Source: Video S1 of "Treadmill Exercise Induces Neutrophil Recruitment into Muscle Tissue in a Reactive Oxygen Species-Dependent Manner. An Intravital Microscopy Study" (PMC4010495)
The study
The authors run mice on a treadmill until fatigue, then film small veins (postcapillary venules) in the exposed quadriceps of the living, anaesthetised animals at several times afterwards. They test what reactive oxygen species do to the behaviour of leukocytes (white blood cells) there.

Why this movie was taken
It is the non-exercised control, to be compared with a movie from an exercised mouse. The mouse is probably wild-type C57Bl/6 (the caption does not give the strain), with no drug treatment mentioned. Rhodamine 6G, injected into the blood, makes leukocytes fluoresce; the authors also used labelled platelets to judge blood flow. Single grayscale epifluorescence view, 20x objective. Venules chosen for the study were 30–40 µm wide. The authors call a leukocyte adherent if it stays still on the vessel wall for at least 30 s, and rolling if it moves more slowly than the red cells. Frame interval and playback speed are not stated; no clock or scale bar is visible.

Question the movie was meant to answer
How do labelled leukocytes behave in a muscle venule of a mouse that has not exercised, and do any roll along or stick to its wall?

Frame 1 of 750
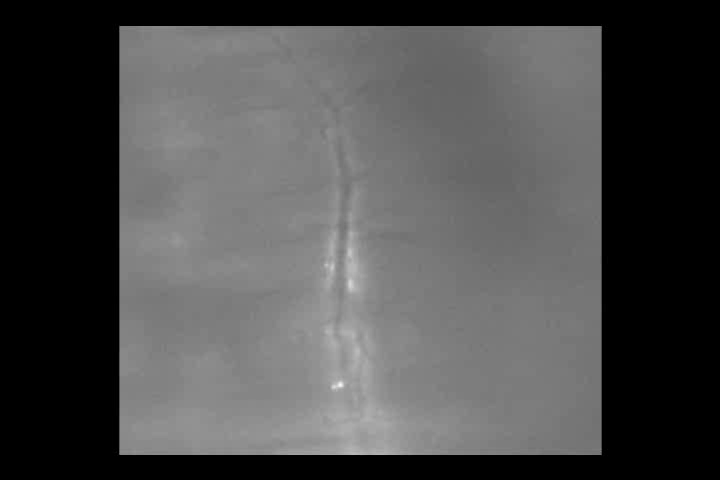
A postcapillary venule drains capillary blood from the quadriceps, and its endothelium is the main place where leukocytes leave the stream. Known from other venules: red cells push leukocytes toward the wall, where endothelial P- and E-selectin catch their ligands in brief bonds that make the cells roll. Chemokine signals then activate leukocyte integrins, which grip ICAM-1 and stop the cell. Resting endothelium shows little of this adhesive machinery, whereas reactive oxygen species can raise it. This unexercised mouse therefore gives the baseline against which exercise will be judged.

Here the venule runs through the muscle as a dark column, probably blood dense with unlabelled, light-absorbing red cells, and forks into fine branches at one end. Paler flanks probably mark the wall and adjoining tissue, which can also take up rhodamine 6G. A compact, two-lobed bright body lies toward the end opposite the fork, most likely one or two labelled leukocytes, though a platelet clump is possible. A few smaller bright spots sit along the flanks midway and may be wall-associated cells, perivascular cells or leukocytes about to enter. The muscle shows no crowd of leukocytes lining the vessel. One frame cannot reveal flow, rolling or adhesion; that depends on whether these bodies stay put.

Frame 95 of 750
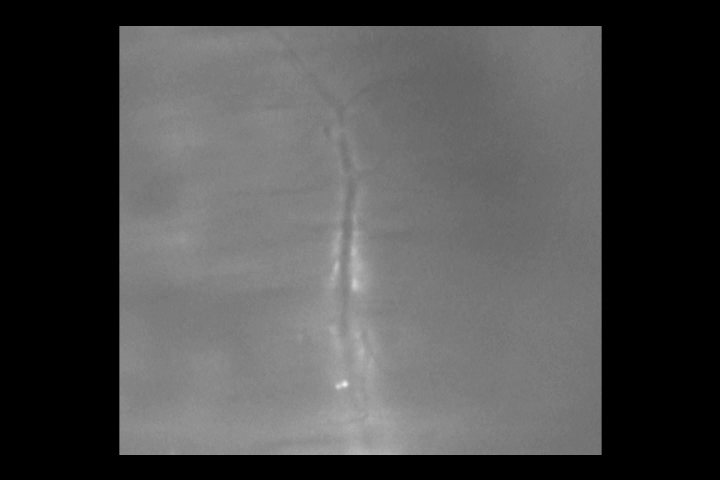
The venule is draining leukocytes away from its fork without keeping them. A labelled cell lying against one flank at frame 1 slips into the lumen by frame 9 and is carried toward the two-lobed body, lost after frame 17. A second arrives through the muscle, probably in a capillary tributary nearer the fork, enters at about frame 21 and runs the same way until about frame 41. In the lumen they cover roughly half to nearly one lumen width per frame, and the second speeds up downstream, as expected of cells moving with the blood rather than braked by selectins, although red cells can't be followed for comparison. A further cell runs down the longer branch toward the fork at frames 83–87, fitting the same drainage direction. Near the fork, a faint, out-of-focus body drifts the same way more slowly from about frame 80; slow rolling or slower flow could explain it.

The two-lobed body and the remaining flank spots keep their places relative to the vessel while the whole muscle shifts slightly, so the body is either held firmly, perhaps by integrins, or lies outside the lumen. Without a frame interval, it can't be said to meet the 30 s adhesion criterion. No new cell has stopped on the wall, as expected of resting endothelium.

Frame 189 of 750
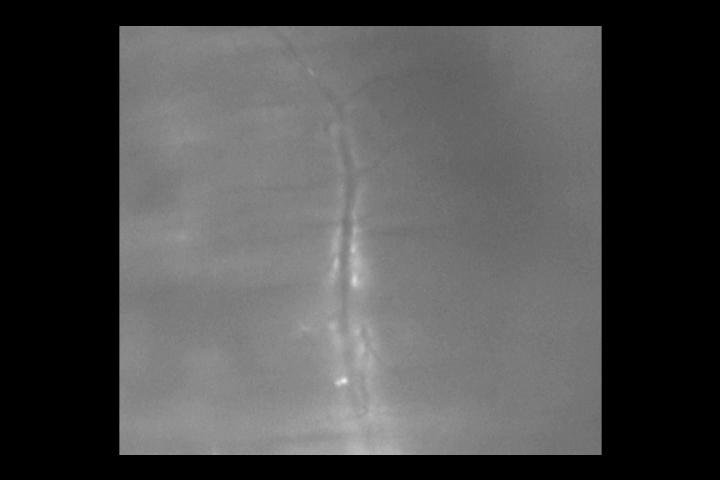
The fine branches are delivering labelled cells to the venule, but its wall still captures none. In the longer branch one leukocyte appears at frames 139–143, a second at 179–181 and a third at 187–189, each moving toward the fork and faster than the cells seen earlier in the lumen. These are separate cells in transit, and they support drainage through the fork into the venule. The faint, out-of-focus body near the fork keeps drifting downstream until about frame 111, when it is lost.

The faint spot in the muscle beside the venule at frame 95 is not seen in the middle of this interval. A spot in the same stretch then closes on the flank by about three lumen widths between frames 181 and 189, as expected of a leukocyte carried along a slightly out-of-focus capillary that empties into the venule.

The muscle shifts briefly around frame 126, perhaps with a breath or twitch, and the two-lobed body and flank spots move with it. This supports firm anchorage, but not whether they sit inside the lumen. No new cell joins them, consistent with endothelium displaying few active adhesion molecules.

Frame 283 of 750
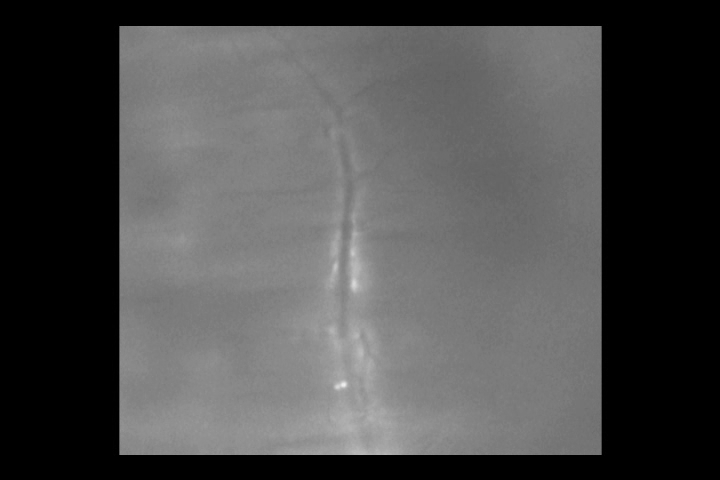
The capillary leukocyte joins the venule and is swept on without being held. It brightens as it reaches the flank at frame 193, is inside the lumen by 195, and is carried away from the fork until it is lost after 199. This links the muscle spot to a capillary tributary and confirms that the venule drains from the fork toward the two-lobed body. The leukocyte in the longer branch reaches the fork at 193, and others run down the same branch at about 247–251 and 269–275.

A faint labelled body also moves down the lumen from about frame 227, passes between the midway flank spots at 251–255, and is lost in the 260s. It covers roughly a third of a lumen width per frame, slower than the earlier cells; it may roll, travel near the wall, or lie in slower flow.

The two-lobed body keeps both its place on the drifting muscle and the orientation of its lobes. A rolling pair would tumble and a crawling leukocyte would shift or change shape, so firm attachment or a site outside the lumen remains the best reading. The flank spots are equally fixed. No new cell has stopped on the wall, consistent with endothelium that offers few active adhesion molecules, which this movie does not measure directly.

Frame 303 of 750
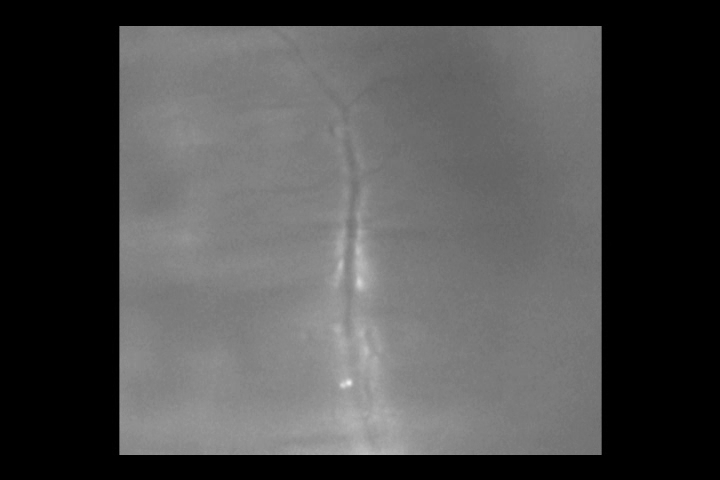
The venule wall gains no leukocyte over this short stretch, and no labelled cell can be followed through the lumen or the fork. That fits few cells arriving and little capture by the endothelium, but free-flowing cells could cross the view between exposures or blur too faintly to see, so it doesn't show that blood flow has paused.

The muscle shifts around frames 290–293 and largely recovers by frame 297, probably with a breath or slight twitch. The two-lobed body, the flank spots and the vessel move together, so none of these cells is rolling or crawling noticeably.

The two-lobed body lies close to where the venule's dark blood column fades, probably as the vessel leaves the focal plane. The body stays sharp there, so it may sit beside or above the vessel rather than on its inner wall. Its immobility alone therefore shouldn't count as leukocyte adhesion.

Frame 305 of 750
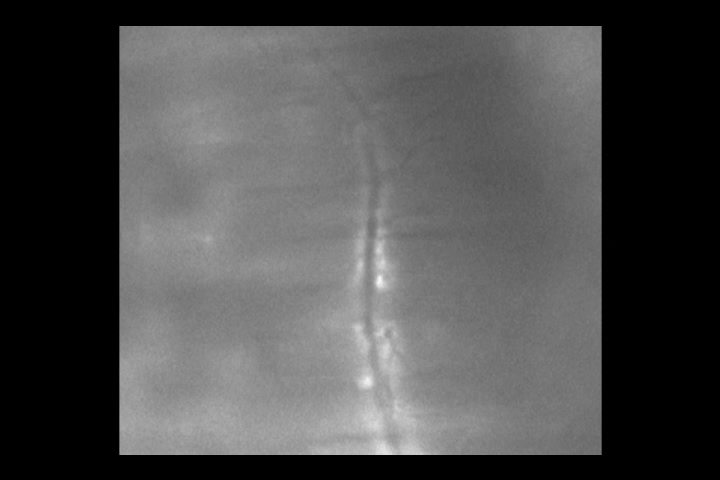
The muscle moves abruptly between frames 303 and 304, probably with a twitch or breath, though a stage or focus adjustment could do the same. The leukocytes themselves have not responded: the two-lobed body, the flank spots and the venule are all carried sideways together. The two lobes merge into one blurred spot as depth changes, so the cells have not fused or rearranged. Likewise, the extra beads along the midway flank are probably resident cells or stained wall coming into focus, not leukocytes newly captured by the endothelium.

The shift brings the deeper or shallower stretch of venule into view, where its dark blood column bends past the two-lobed body, confirming that the body lies beside the column. It blurs as the column sharpens, so it sits at a different depth. That favours a site outside the venule's lumen, in perivascular tissue or a small neighbouring vessel, though a cell on the wall's upper or lower side isn't excluded. No rolling cell is visible.

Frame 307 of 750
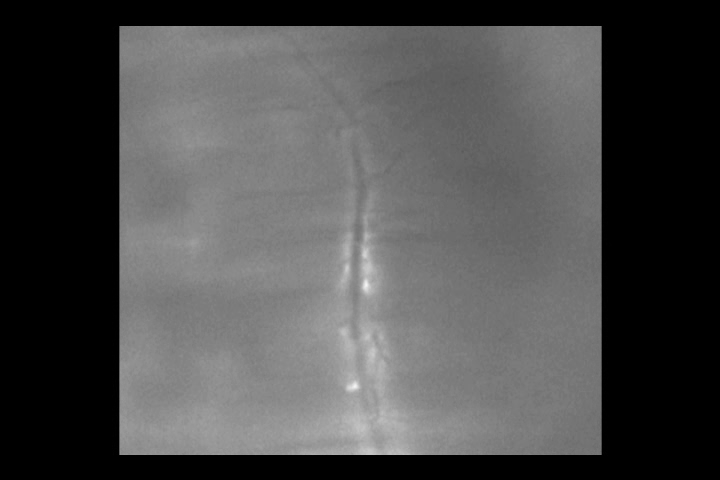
The muscle is relaxing back from the abrupt displacement, and the leukocytes still show no response of their own. The venule, flank spots and two-lobed body slide back together, and the spacing between the body and the brightest flank spot is essentially unchanged. A rolling or crawling cell would have broken step with the tissue, although two frames are too few to exclude slow crawling.

The body's two lobes separate again as it sharpens, confirming that their merging was a change of depth, not cell fusion. The dark blood column beside it loses contrast as this happens, which again suggests that the body and the lumen lie at different depths and favours a perivascular cell over an adherent one.

Some flank beads become less distinct, as expected of fixed cells or stained wall shifting in focus. A fine dark line now shows within the flank opposite the body, probably a small neighbouring vessel. No labelled cell can be identified rolling or newly held on the endothelium.

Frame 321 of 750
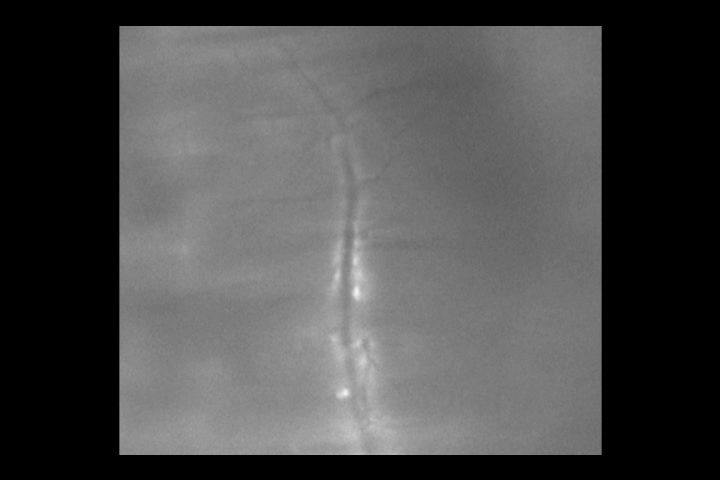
The mouse's breathing is probably what moves this muscle, while its leukocytes stay put. After the large displacement the tissue settles until about frame 316, then shifts again by frame 321. Displacements near 290, 304 and 320 suggest a rhythm, which makes an isolated stage adjustment less likely, though three are too few to settle it.

The fixed cells again trade sharpness: the two lobes separate cleanly while the flank beads soften, then blur together as the beads, and the fine vessel in the opposite flank, sharpen. This repeat strengthens the case that the body and the venule's midplane lie at different depths, so it is probably perivascular, although a cell on the upper or lower wall remains possible. The body's spacing from the brightest flank spot is unchanged, giving no sign of rolling or crawling.

No labelled cell is seen travelling through the lumen or branches, or newly stopping on the endothelium. The baseline thus remains one of little visible capture.

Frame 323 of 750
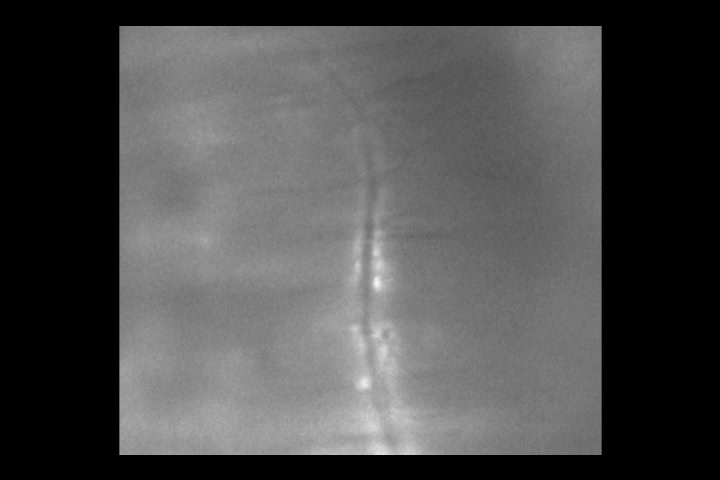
The muscle is still being displaced, probably by the breath or twitch that began near frame 320, and the leukocytes are carried passively. The two-lobed body and the brightest flank spot move together by roughly twice the width of the dark blood column, and their spacing is preserved, so neither is visibly rolling or crawling.

The body softens further and the venule near the fork fades with it, while the brightest flank spot stays sharp and the blood column becomes readable beside the body. The body and the fork therefore seem to lie at one depth, and the flank spot and the column beside the body at another. That again favours a body outside the venule's midplane, although tilt or motion blur could contribute and a cell on the upper or lower wall remains possible.

In the opposite flank, the fine dark line fades and a dark spot with a pale rim becomes clearer. It is probably a small vessel turning through the focal plane, or a gap between stained cells. No labelled cell is seen in transit or newly held by the endothelium.

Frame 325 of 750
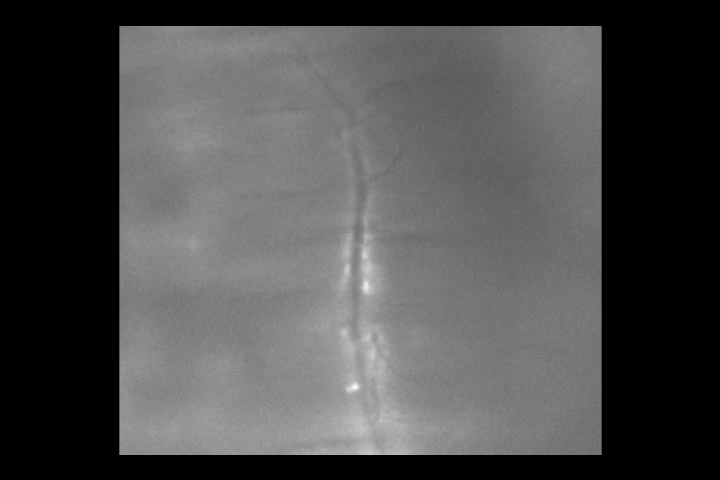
The muscle springs back from its displacement and carries the venule and its leukocytes passively. Nearly all the recoil falls between frames 323 and 324, as expected of a brief breath or twitch. The two-lobed body and brightest flank spot return together by about the width of the blood column, with their spacing essentially kept, so neither shows rolling or crawling.

The body resolves into two lobes again and the venule near the fork regains contrast, while the blood column beside the body fades and the brightest flank spot begins to soften. The venule probably slopes in depth, its lumen leaving focus near the body. This remains compatible with a body in perivascular tissue or a small neighbouring vessel, or one on the upper or lower wall.

In the opposite flank, the pale-rimmed dark spot gives way to a thin dark line running along the venule, favouring a small companion vessel over a gap between cells. No labelled cell is seen in transit or newly captured by the endothelium.

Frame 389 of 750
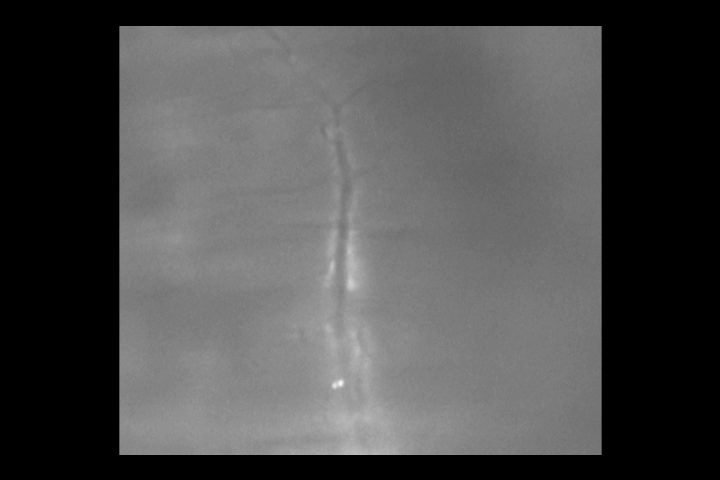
The venule continues to gain no adherent leukocytes, while its longer branch is probably delivering another one. A bright spot sits in that branch at frame 389, where earlier cells ran toward the fork. One clear sighting gives no direction of its own, but a leukocyte in transit toward the venule is now more likely than a stained wall detail coming into focus.

The muscle keeps shifting gently, probably with breathing, and displaces most around frames 357 and 389. The two-lobed body and brightest flank spot travel together with their spacing kept, so neither is visibly rolling or crawling. At those displacements the body resolves into two compact spots with the same orientation, favouring two neighbouring leukocytes over one, though a platelet clump remains possible. The flank beads and companion vessel soften at the same time, so the flank spot's dimming at frame 389 is probably a focus change, not a cell detaching.

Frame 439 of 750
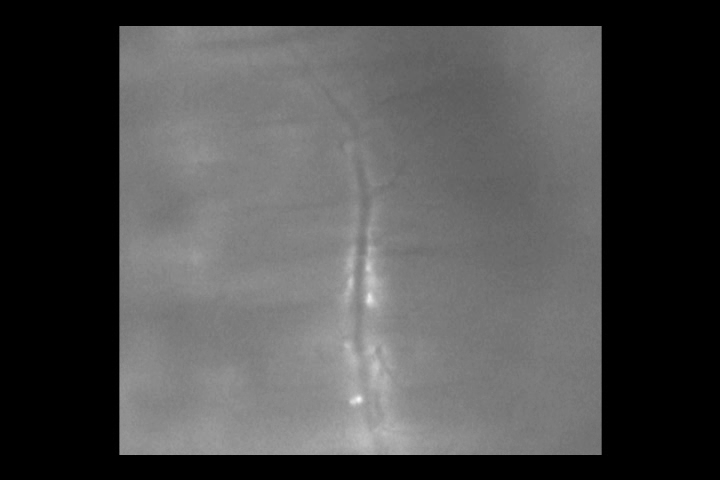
The unexercised endothelium again captures no new leukocyte that I can see. The spot in the longer branch moves on at once: it has covered most of the way to the fork by frame 391 and is at the fork by 393. It was therefore a labelled cell draining toward the venule, not a stained wall detail, and at that pace it was not rolling visibly.

The muscle swings out and back, displaced at frames 397 and 414 and returned at 406 and 422, then shifts farther by 439. The first swings match the roughly 15-frame spacing seen around 290–320. If each is a breath at a rate plausible for an anaesthetised mouse, the movie runs near real time and a 30 s test of adhesion would need most of it; this is a guess.

The brightest flank spot regains its brightness at each displacement, confirming that it had only lost focus. It and the two-lobed body keep their spacing, with no sign of rolling or crawling.

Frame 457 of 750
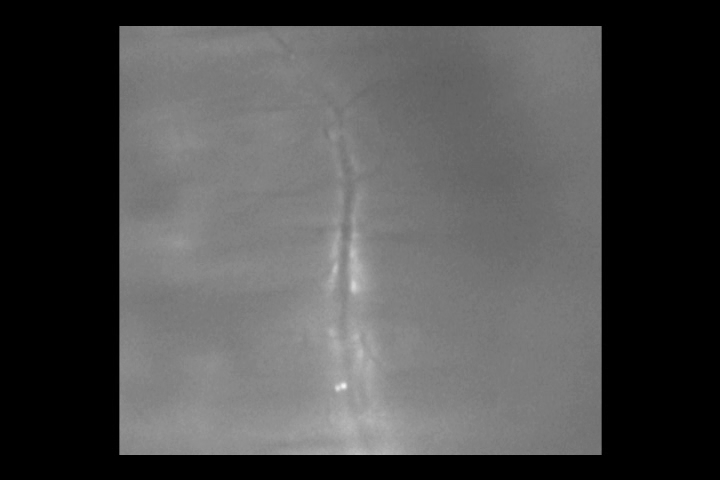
The resting venule still shows no visible leukocyte capture: no labelled cell newly stops on its wall. The muscle rocks by small steps until frame 454, then shifts farther by frame 457, probably with breathing. The two-lobed body and brightest flank spot ride along with their spacing essentially kept, so they show no rolling or obvious crawling.

With that last shift the body resolves into two compact spots and the fork's branches sharpen, while the flank beads soften, as at frame 389. A bright spot again shows in the longer branch, where the spot at 389 proved to be a cell running to the fork. This is therefore probably another leukocyte in transit toward the venule; a wall detail seen only at that depth is less likely. Leukocytes arriving singly and at intervals fit a resting circulation from which the endothelium captures little.

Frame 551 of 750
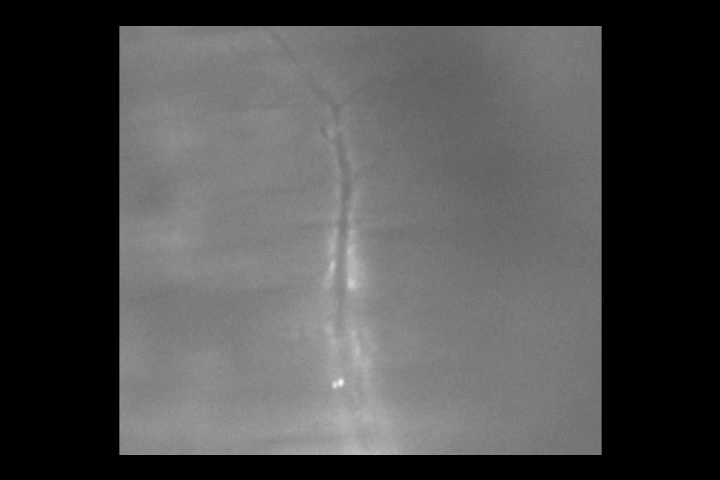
The unexercised endothelium still captures no visible leukocyte, although the venule keeps receiving them. The spot in the longer branch at frame 457 runs on to the fork by 461, and another cell follows the same path at 545–549, so both were leukocytes draining toward the venule. Farther along, a faint, out-of-focus body drifts down the lumen, away from the fork, between about frames 457 and 477, covering roughly a third of a lumen width per frame. It may be rolling or carried in slower flow, and it doesn't visibly stop for long. Sparse, fast-flowing cells could still pass unseen.

The muscle keeps shifting, probably with breathing, and carries the two-lobed body and brightest flank spot along with their spacing kept. The lobes partly merge around frames 488–520 while the flank beads sharpen, then separate as the beads soften by frame 551, so this is again a depth change, not shape change or crawling. The pair has now held its place for over 550 frames, which suggests firm attachment but doesn't show whether it sits on the endothelium or outside it.

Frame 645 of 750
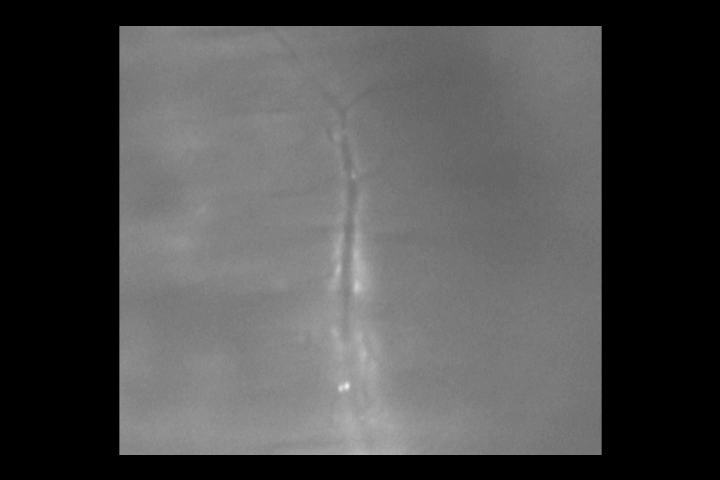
The venule wall catches a leukocyte. A blurred labelled body crosses near the fork at about frames 609–615, then sharpens beside it at 617–619, probably in a small vessel joining there, and reaches the lumen's edge by 625. It moves downstream across the lumen at 631–637, slowing steadily, and by about 641 has stopped against the opposite edge, just where a fine dark side vessel meets the venule. It stays there through 645. Deceleration along the wall and then arrest is what rolling followed by adhesion would look like, probably selectin braking and then integrin grip, although these molecules aren't shown and a cell lodged at the side vessel's mouth would look similar. Known from other work, red-cell collisions near capillary–venule transitions press leukocytes to the wall and favour adhesion (PMC6008471).

The longer branch also delivers a leukocyte to the fork at about 577–583. At frame 645 a faint spot appears in the muscle beside the venule, perhaps another cell in an out-of-focus capillary.

The two-lobed body and brightest flank spot keep their spacing as the muscle shifts, most visibly around frame 582, where the lobes briefly blur together. Neither shows rolling or crawling.

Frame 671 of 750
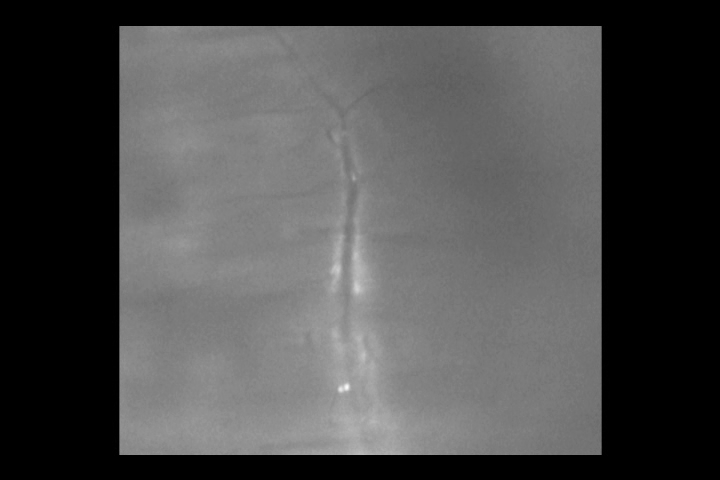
A leukocyte is being carried through a capillary to the venule, supporting the earlier guess about the faint muscle spot. From frame 645 to 661 it closes most of the gap to the flank, covering about five lumen widths and sharpening as it nears the focal plane. It looks elongated at 661, as expected of a stiff white cell squeezed by a narrow vessel. The picture is frozen from 661 to 667, so its apparent halt there says nothing about flow. By 669 it lies against the nearest flank bead, which looks brighter and broader because the cell has been added to it, and by 671 it has moved little farther. This repeats the capillary entries seen earlier. A blurred ring farther out also moves toward the venule, so it is probably a second leukocyte in a tributary nearer the fork.

The leukocyte at the side-vessel junction stays in place through 671, shifting by less than a fifth of the lumen's width since it stopped. It therefore behaves as an adherent cell rather than a rolling one, but 30 frames can't establish 30 s of adhesion without a frame interval. The two-lobed body stays fixed.

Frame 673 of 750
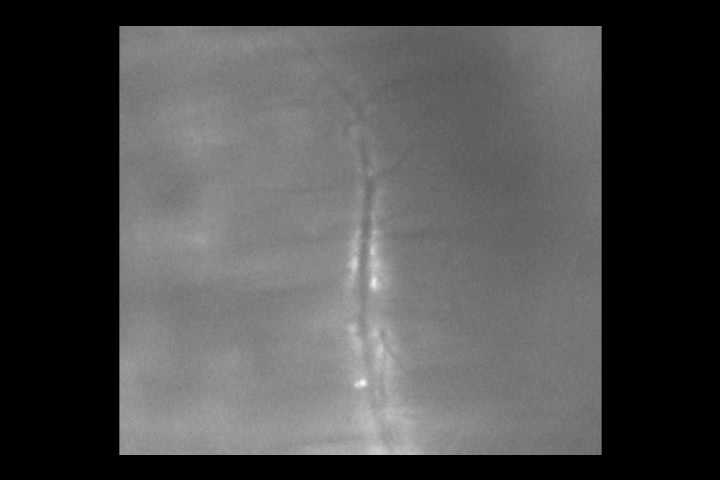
The muscle makes another abrupt movement, probably a breath or twitch, and carries its leukocytes passively. Nearly all of it falls between frames 671 and 672. The two-lobed body and brightest flank spot travel together by about twice the lumen's width with their spacing kept, so neither visibly rolls or crawls. The lobes merge while the column bending past the body and the companion vessel sharpen, the same change of depth as before.

The leukocyte that came through the capillary remains against the flank bead, now a little closer to the lumen. The flank beads tighten into compact spots, so part of the bead's earlier breadth was focus, but its extra brightness persists and marks the cell waiting at, or squeezing through, the venule's margin.

At the junction, the side vessel becomes clear while the leukocyte fades, though a trace remains at the same place on the lumen's edge. It dims as the tissue changes depth, so this is probably loss of focus and not release. Firm adhesion for 30 s remains unproven.

